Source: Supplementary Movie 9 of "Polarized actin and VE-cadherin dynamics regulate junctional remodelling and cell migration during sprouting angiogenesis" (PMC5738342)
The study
The authors use cultured human umbilical vein endothelial cells (HUVECs), mouse and rat retinas and sprouting assays to study how the junction protein VE-cadherin, actin, contractility and microtubules relate to cell shape and migration, with and without VEGF.

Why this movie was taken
It tests the role of actin/myosin II contraction. Confluent HUVECs express VE-cadherin-EGFP (green), which reports VE-cadherin, an adhesion protein of endothelial cell-cell junctions. The ROCK inhibitor Y27632 (10 µM) blocks actin/myosin II-based contraction; the right panel label spells it Y27634. Left panel: control before ROCK inhibition. Right panel: immediately after adding the inhibitor. Fluorescence live imaging in this paper was by spinning-disc confocal microscopy. Each panel has its own clock (hh:mm): the left reads 00:00 to 00:52, the right 00:00 to 04:00. Both panels open on what looks like the same image, so how the two clocks relate is unsure. Red arrows, where present, were added by the authors. Scale bar 20 µm.

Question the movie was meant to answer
Does blocking ROCK alter the VE-cadherin junctions or the outlines of the cells, and if so how and when, compared with the control period?

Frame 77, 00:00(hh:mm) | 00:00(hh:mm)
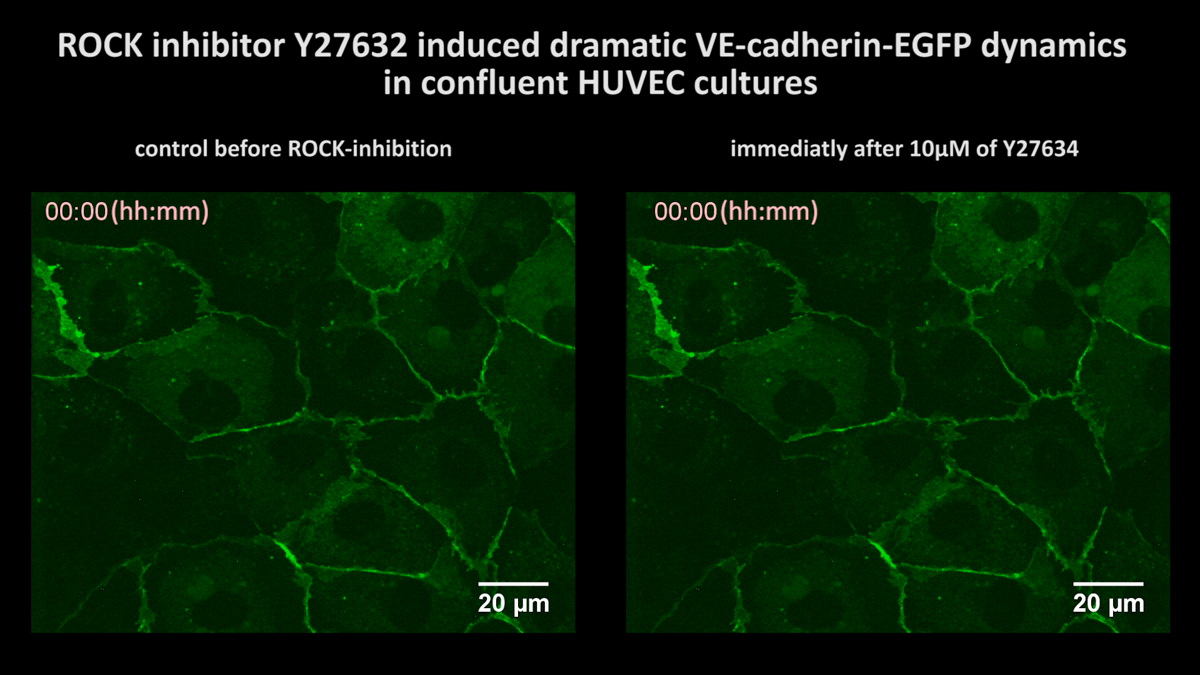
These human endothelial cells form a confluent sheet, held together by VE-cadherin, which binds its counterpart on the neighbouring cell and connects through catenins to actin inside. From other work, ROCK keeps myosin II active, partly by restraining myosin phosphatase, so actin bundles pull on these contacts, while Rac- and Arp2/3-driven protrusions push membrane across them and seed new adhesion. Junction shape reflects that balance. Y27632 should remove much of the pull, testing whether contraction holds junctions and cell outlines in place.

At this baseline the sheet appears under moderate tension. The cells are broad polygons, and many borders carry VE-cadherin as thin, fairly straight lines meeting at corners. Other stretches are serrated, with short spikes at an angle to the border, probably where actin bundles pull on the contact. A few contacts are wider: the upper-left cell has a thick, ragged VE-cadherin band, and sheet-like patches sit at some corners, probably where neighbouring membranes overlap. Some borders are faint or interrupted, but uneven VE-cadherin-EGFP expression between cells could explain this, so they need not be gaps. Intracellular puncta are probably VE-cadherin in transport vesicles, and the dark ovals are nuclei. Both panels show the same cells in the same state, so no drug effect is visible yet.

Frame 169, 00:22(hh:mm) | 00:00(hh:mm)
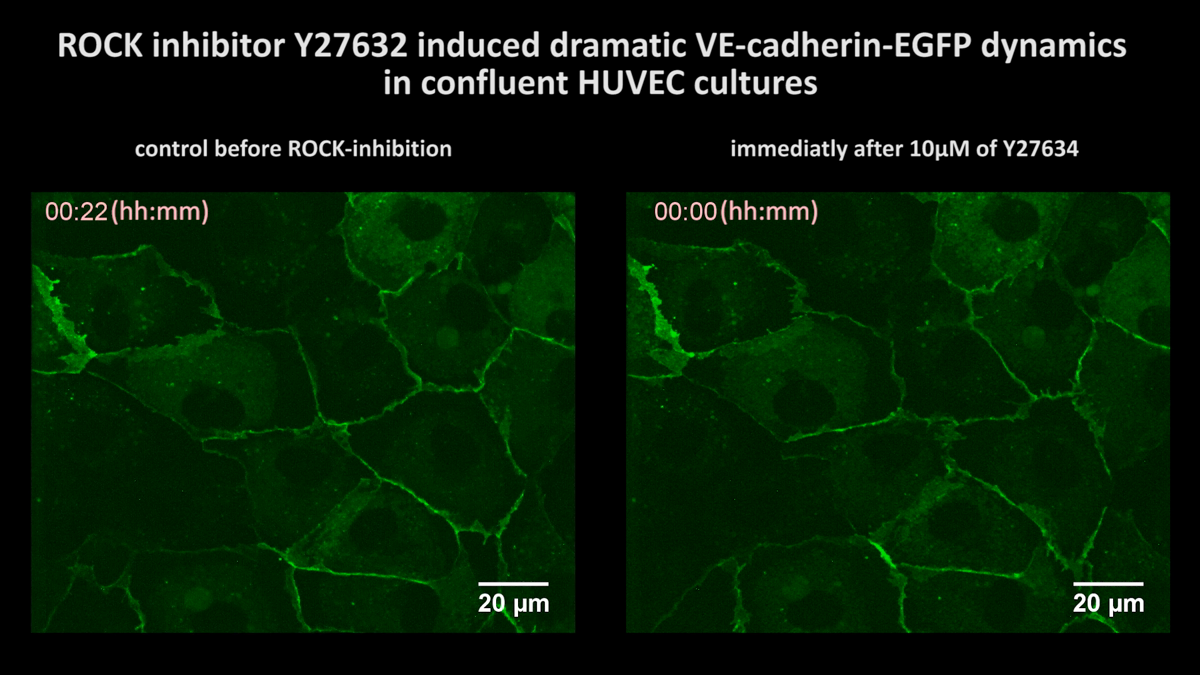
With contractility intact, the control sheet keeps remodelling its contacts while its cells hold their neighbours and broadly polygonal outlines. Over 22 minutes the dominant change is consolidation. The patchy, interrupted contact in the centre of the sheet gathers VE-cadherin into a nearly straight, continuous line, its sheet-like patch shrinking toward the corner. The spiky border to its upper right smooths, and the thick band at the lower corner thins. Along the right border of the roughly triangular cell below the centre, a patch already present at 00:00 broadens by 00:04 and has condensed into the line by 00:14, and two lines at the lower-right corner of the large central cell, apart at first, have almost met.

This fits a known endothelial cycle: small Arp2/3-driven protrusions overlap a neighbour and seed VE-cadherin plaques (PMC7815704), then actomyosin probably gathers these into a line. Actin is not labelled here, so that is inference. Not every contact matures, as the upper-left band stays broad and ragged.

Because the central interruption filled in between the same cells, uneven expression alone cannot explain it, as I suggested earlier. The treated panel is still held at 00:00, so it says nothing yet about the drug.

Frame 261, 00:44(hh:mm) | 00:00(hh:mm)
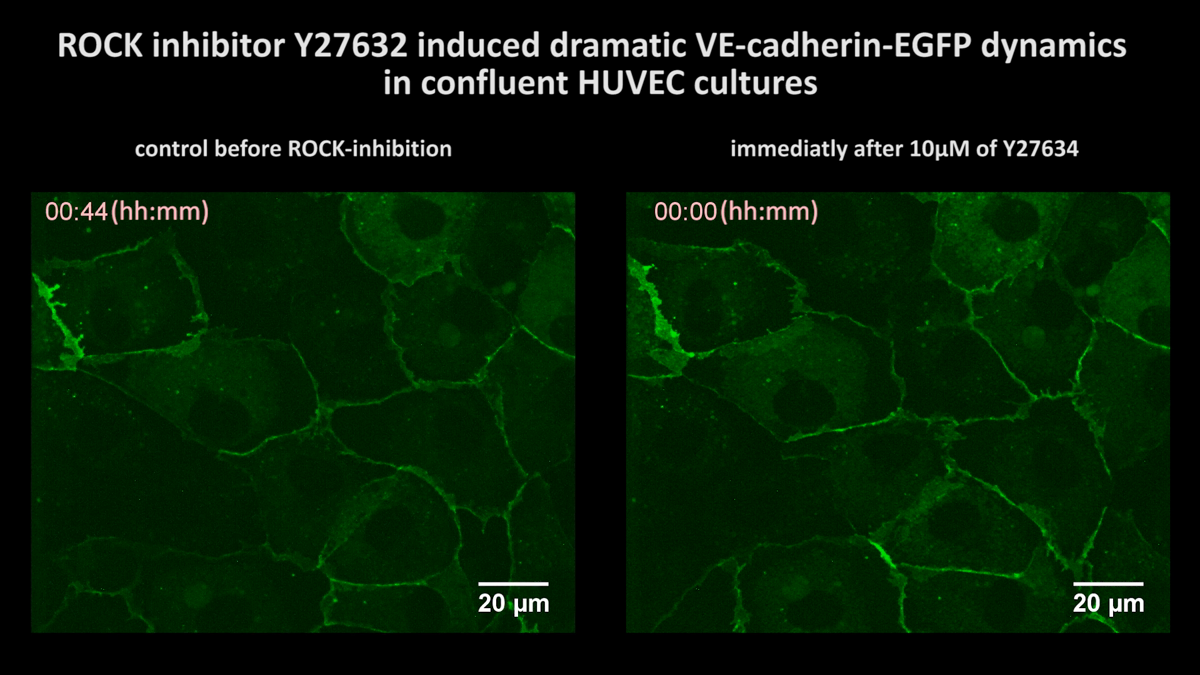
With contractility intact, the control cells keep their neighbours while their borders slide, bend and reorganise, so the straightening I described earlier is a passing state rather than an endpoint. The central contact that had become nearly straight now bows outward around the roughly triangular cell below it, and its VE-cadherin weakens toward the central corner, where a small, irregular patch persists. That cell's lower-left corner shifts inward by roughly 10 µm, and the upper-right cell's once smooth left border becomes thinner and more serrated. Meanwhile, the upper-left band, which had stayed broad, gradually condenses into a narrower, spiked strip as that cell's opposite edge draws inward.

Neighbouring cells probably pull and protrude unequally, so contacts gather in one place and loosen in another. VE-cadherin signal falls across much of the sheet, which photobleaching could explain, so I would not read it as lost adhesion. The treated panel remains held at 00:00; this normal remodelling is the benchmark for any drug effect.

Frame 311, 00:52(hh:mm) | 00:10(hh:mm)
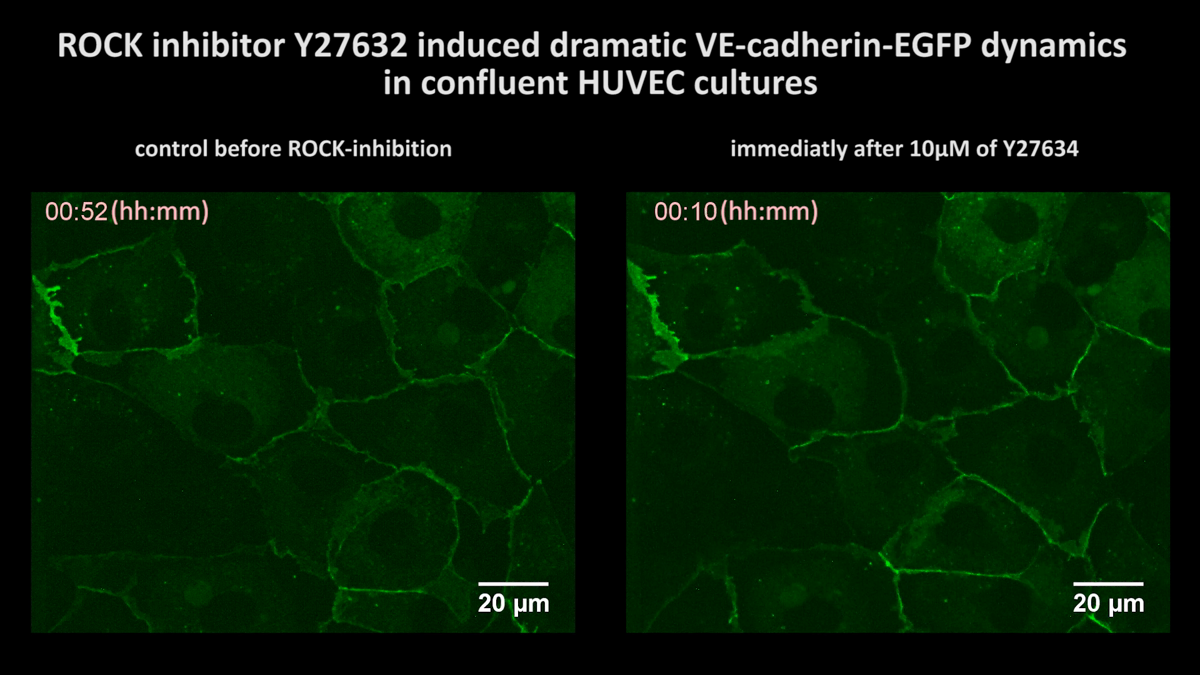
The cells in the treated panel reveal nothing yet about ROCK inhibition, because from 00:00 to 00:10 they repeat the control cells image for image at the same clock times. What changes here is therefore remodelling with contractility intact. The elongated cell left of the central corner has its right border relax from a kinked line into a smooth, outward arc, the patchy central corner thins, and the bright VE-cadherin strip at the triangular cell's lower-left corner shrinks. A kinked contact can thus smooth while ROCK is active, probably because neighbours pull and protrude unequally, so smoothing alone is no sign of lost tension.

The control cells do not rest in their last minutes. Between 00:44 and 00:52 the triangular cell's pointed lower-left corner bulges into a curve, so the cell begins to round, and the upper-right cell's left border widens into a band of VE-cadherin, probably where membranes overlap. Curved outlines and wide contacts therefore belong to the normal range against which any drug effect has to be judged.

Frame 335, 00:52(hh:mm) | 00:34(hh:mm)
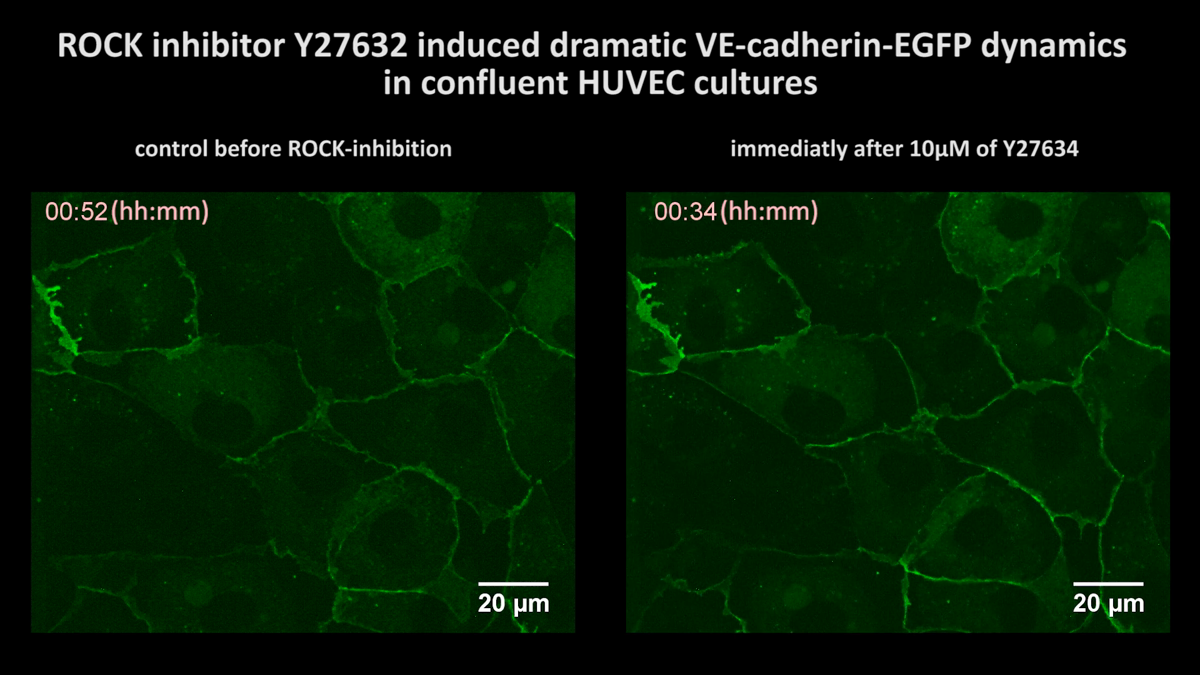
The cells are still showing contractile remodelling, not a drug response, since every treated image up to 00:34 matches the control image at the same clock time. Between 00:10 and about 00:22, VE-cadherin fills the faint diagonal contact running from the central corner to the triangular cell, and the interrupted border on the right of the large central cell closes toward a continuous line, probably as overlapping membranes condense into linear adhesion. By 00:34 the central corner holds a small irregular patch, the upper-right cell's left border is more serrated, the upper-left cell has drawn its right edge inward, and VE-cadherin beneath the triangular cell has dimmed. Neighbours stay joined, and the cells still pull corners and edges inward.

The inhibitor was therefore probably added later than this panel's zero, despite its label. The replay strengthens one point about the untreated sheet: within half an hour a contact can fill, straighten and start to loosen again while its cells keep the same neighbours, so borders turn over much faster than cells exchange partners.

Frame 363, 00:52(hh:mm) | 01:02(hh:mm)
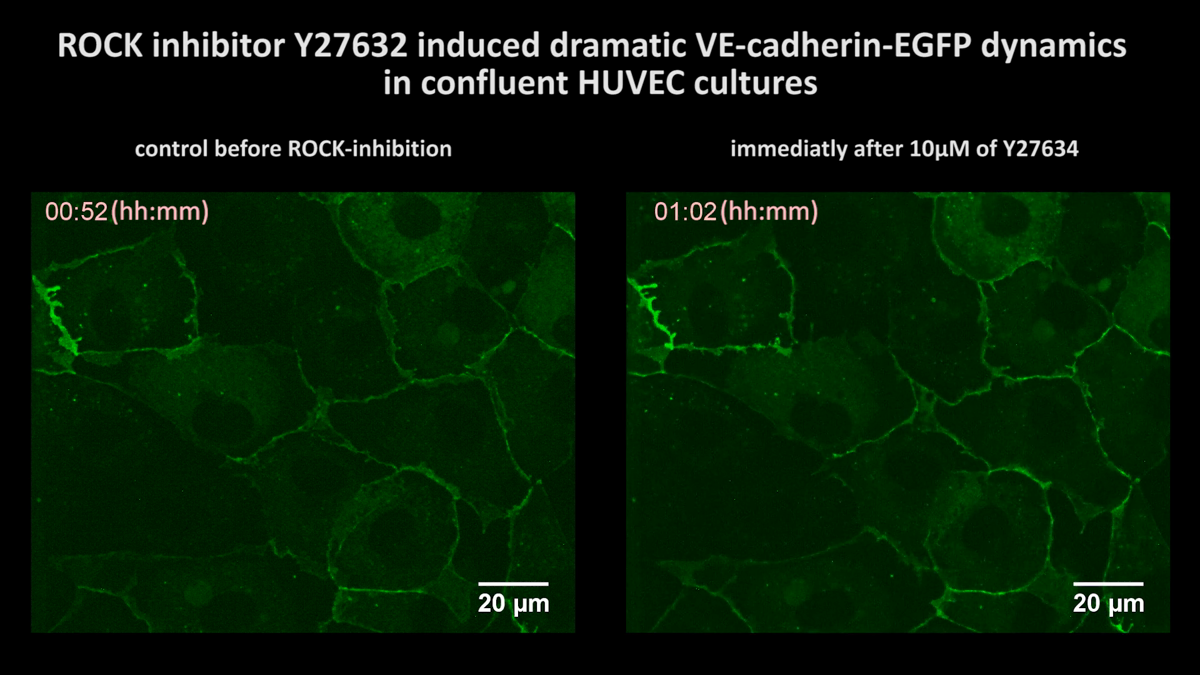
The cells have at most begun to respond by the end of this interval. Up to 00:52 they repeat the control recording image for image, including the triangular cell rounding as its lower-left side bulges outward. New images begin at 00:54, where the whole field also steps sideways by about 0.4 µm, as it might if the dish was touched while drug was added. That makes about 00:52 to 00:54 the likely start of ROCK inhibition, though the movie does not mark it.

Over the next eight minutes the elongated cell pushes a frilled edge upward over its neighbour, probably a protrusion, while the patch at the central corner opens small holes. The upper-left cell's lower edge becomes brighter with short spikes, and the doubled VE-cadherin line on the large central cell's right side merges into one. In other HUVECs, the same dose dissolved stress fibres and increased protrusion within minutes (PMC13137838), so these could be first effects. However, the borders carry no more free spurs than control borders did, and control edges also frilled, so nothing here yet exceeds normal remodelling. Neighbours stay joined and keep their overall outlines.

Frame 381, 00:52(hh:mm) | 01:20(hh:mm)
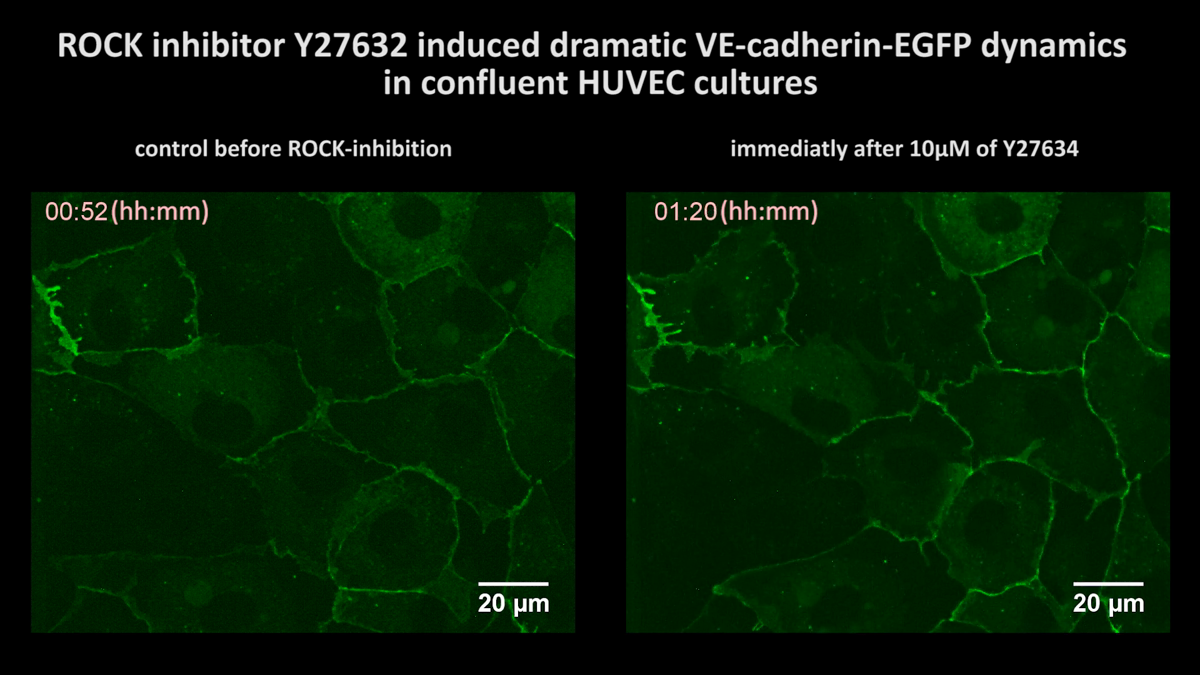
The cells now protrude more visibly along several borders, as expected if ROCK inhibition lowers myosin pull while Rac- and Arp2/3-driven protrusion continues. The elongated cell's frilled upper edge grows into a spiky veil reaching toward the central corner. By about 01:12 a VE-cadherin sheet spreads from the upper-left cell's lower edge, and another buds from the round cell's top contact into the large central cell, narrowing into a finger by 01:20. Such sheets probably mark overlapping membranes.

Contraction of an overlap is not abolished, however. The broad, dim VE-cadherin band along the round cell's upper-left contact narrows from about 10 µm to roughly 6 µm while it brightens. The loop at the central corner also collapses into a small spiky junction. Along the upper-left cell, the lower edge loses its bright, continuous VE-cadherin, the right edge turns wavy, and the left band lengthens into comb-like fingers.

Outlines are beginning to follow: the lower cell has a clear, tapered left tip that draws back, and the large central cell's left border bows. Neighbours remain joined, so adhesion is redistributed rather than lost. Control contacts also remodelled, and neither actin nor myosin is imaged.

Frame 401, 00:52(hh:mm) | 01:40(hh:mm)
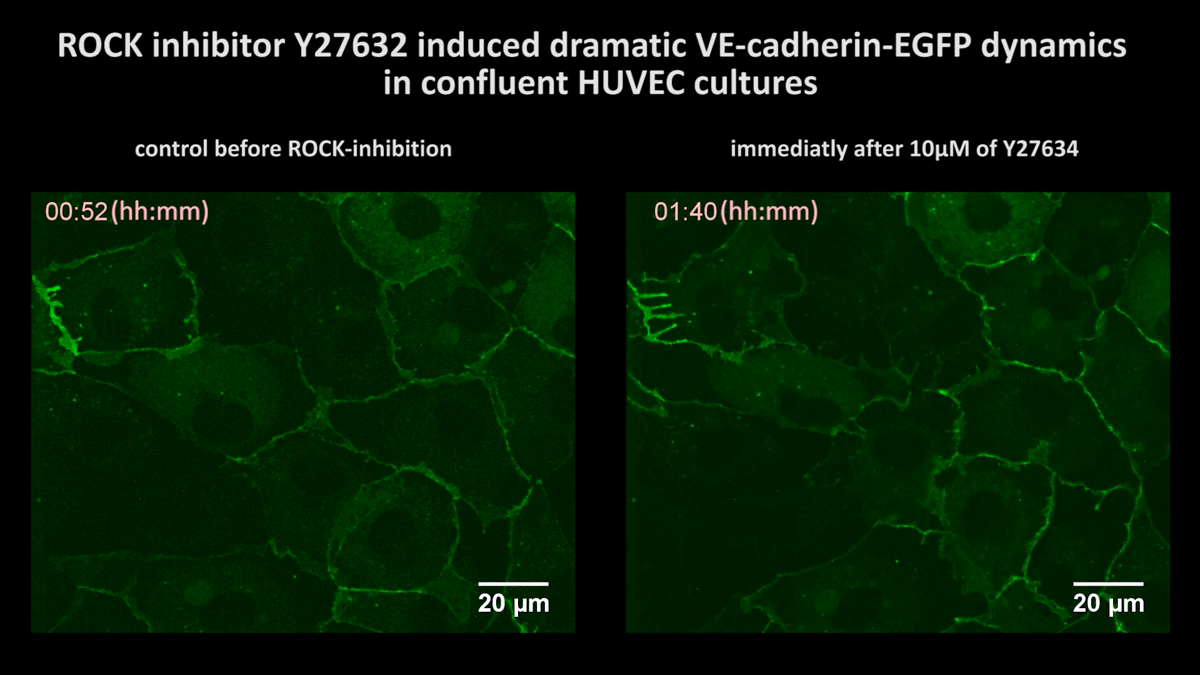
The cells are now losing stable polygonal borders and taking on branched, curved outlines, as expected if weakened myosin can no longer restrain protrusion or gather contacts into lines. By 01:24 the elongated cell left of the central corner carries a row of spikes along its upper-right edge, and the upper-left cell's right edge then folds into lobes with hollows between them. That cell's comb becomes longer parallel fingers, which are probably interdigitated protrusions or inward folds of the contact.

The narrowed VE-cadherin sheet at the round cell's upper-left contact frays after about 01:28 and opens into a ragged loop by 01:40, while a broad, dim sheet spreads from that cell's lower-left edge. The contact running left from the central corner sags into a deep arch and loses VE-cadherin next to the corner, and the lower cell's tapered tip blunts and draws back several micrometres, so edges can still retract.

The upper-left cell's lower edge regains a continuous, spiky line, so the loss I noted was temporary: adhesion is still being rebuilt. Dimmer stretches cannot be called gaps, because membranes are unlabelled.

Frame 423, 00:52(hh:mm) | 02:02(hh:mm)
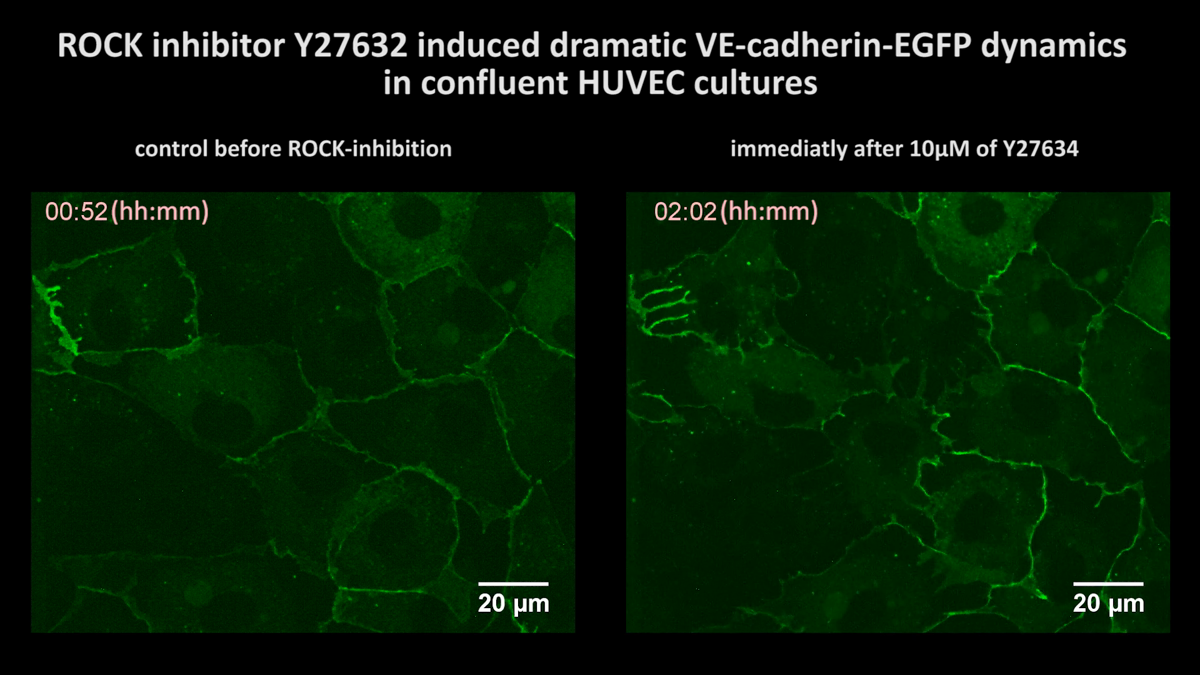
The cells keep adhesion turning over without settling their contacts into stable lines, consistent with weakened myosin pull and continuing protrusion. In the upper-left cell, the VE-cadherin fingers lengthen inward by about 5 µm, and by 02:02 they curve. Strands held taut should stay straight, so this suggests slack or pushed membrane folds. That cell's rebuilt lower edge breaks into short spikes again.

Around the central corner, the arched contact on its left dims but keeps its curve, still detached from the corner. The border running down from the corner folds into a zigzag by 01:56, then splits into spiky pieces, probably because its edges advance and withdraw unevenly. Spikes on the elongated cell's upper-right edge widen into faint, loop-edged lobes.

The round cell behaves differently: its ragged upper-left loop condenses into a bright, winding line, and its right border stays continuous. VE-cadherin can therefore still assemble into lines under the inhibitor, perhaps through residual contractility or adhesion clustering, so steady pull seems more important for keeping some borders straight than for forming them.

